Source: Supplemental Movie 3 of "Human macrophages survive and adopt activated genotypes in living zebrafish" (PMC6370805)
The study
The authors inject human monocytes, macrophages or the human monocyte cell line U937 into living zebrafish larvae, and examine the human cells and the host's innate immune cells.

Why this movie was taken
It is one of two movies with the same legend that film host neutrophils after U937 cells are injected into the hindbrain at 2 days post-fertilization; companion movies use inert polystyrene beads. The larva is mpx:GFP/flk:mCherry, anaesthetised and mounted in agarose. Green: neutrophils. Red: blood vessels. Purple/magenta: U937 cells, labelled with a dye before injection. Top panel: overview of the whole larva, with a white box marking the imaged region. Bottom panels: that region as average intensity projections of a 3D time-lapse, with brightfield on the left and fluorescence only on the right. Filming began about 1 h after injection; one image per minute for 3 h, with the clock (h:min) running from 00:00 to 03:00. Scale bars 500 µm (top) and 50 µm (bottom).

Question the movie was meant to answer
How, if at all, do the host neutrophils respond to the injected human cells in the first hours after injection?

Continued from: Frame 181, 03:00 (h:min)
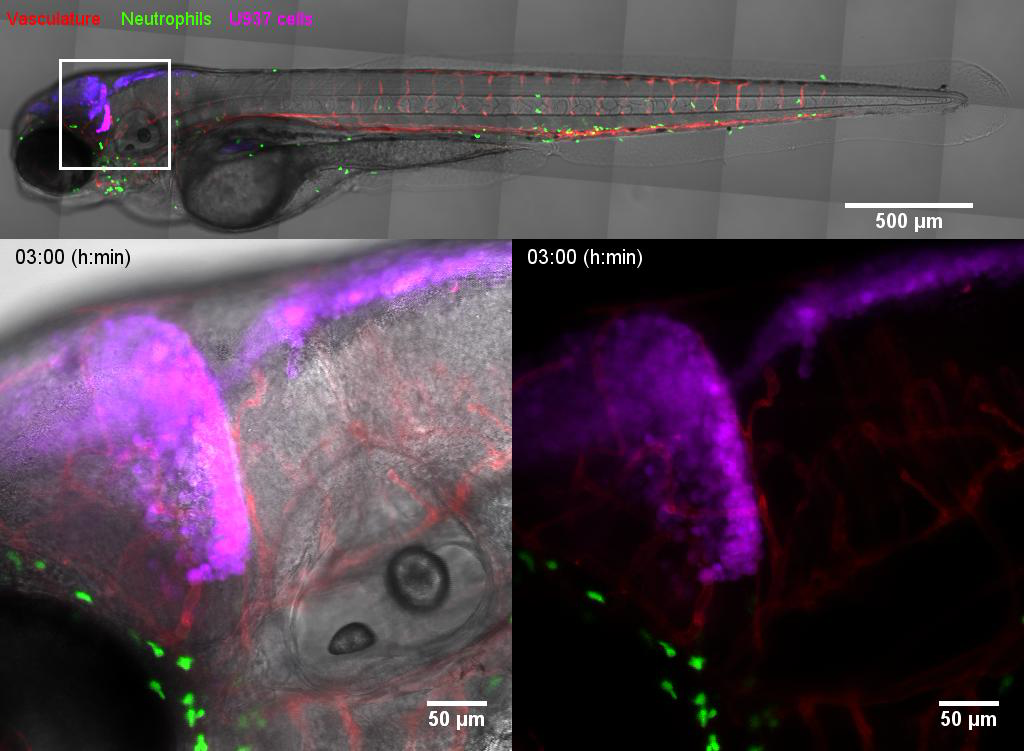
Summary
A 2-day larva relies on innate cells, and its mpx:GFP neutrophils patrol by amoeboid crawling, steered by chemokines and damage signals and probably by tissue planes. U937 cells fill brain fluid spaces as a hindbrain-roof layer and a dense mass farther forward. At 00:00 one neutrophil already overlaps that mass, while most in the imaged region cluster below the ear. Four visits to the mass can be followed, one after another. The first visitor stays until about 00:20, with one short excursion. The second enters from behind at 00:34, turns along the inside of the rear border, and is out by 00:49. The third enters the ventral tip around 01:49–01:50, climbs through the scattered cells, and leaves at 02:01. The fourth arrives from the front at 02:24, fades as if moving deeper, lingers inside the rear border, and has probably left by 02:45. Others stop short: about 10 µm from the scattered cells at 01:04, 20–30 µm at 01:42, and nearly 40 µm from the dense mass at 01:23. Traffic along the eye rises around 01:35, 01:58 and 02:36, and ends as a file at 02:55–03:00. The graft keeps its outline. Its dye dims by about a third, but so do the flk:mCherry vessels, so this looks like bleaching, not clearance. Contact and uptake cannot be established from a projection, though visitors that leave carry no extra dye.

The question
The neutrophils respond weakly, if at all: single cells enter the graft, stay about 12–20 min and leave, with no net accumulation. The movie answers this partly. It shows the lack of accumulation clearly in this larva: no more than one neutrophil is seen in the dense mass at any time, including 00:00, 00:41, 01:50 and 02:36, and none is seen there at 03:00. It does not show whether U937 cells cause the visits. Filming began an hour after injection, so an earlier wound response could have been missed. In the companion movies, the second U937 larva has up to three neutrophils over the graft at once, and in the two bead larvae neutrophils also cross the beads, up to three and about six at once. Visiting is therefore not specific to U937 cells, although the injected material is spread differently in each larva and none is uninjected. Unlabelled macrophages may also respond unseen.

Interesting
1. Neutrophils repeatedly use the eye border, ending in single file at 03:00. This could reflect a confined tissue path, or followers responding to leaders (LTB4 is a guess). The pattern is clear, the direction of the last file and the cause are not. Test: faster 3D tracking in uninjected larvae, with LTB4 signalling blocked.

2. The cluster below the ear shrinks to about a fifth of its early GFP area between roughly 01:10 and 02:20, then partly recovers. Neutrophils may be redistributing from a shared reservoir, though movement out of the imaged depth could also explain it. The thinning is clear; the link to the eye file is weak, because the cluster was already recovering when the file formed. Test: photoconvert the cluster and follow its cells, with bead and sham injections.

3. Two of the four visitors become very faint inside the mass, and one of them lingers longest, just inside the rear border. Neutrophils may spend more time deep in the graft than the bright cells suggest, or the border may simply slow them. The faint tracks are fairly clear, their depth is inferred. Test: optical sections through the whole graft with a ventricle-lining marker, counting neutrophils at every depth.

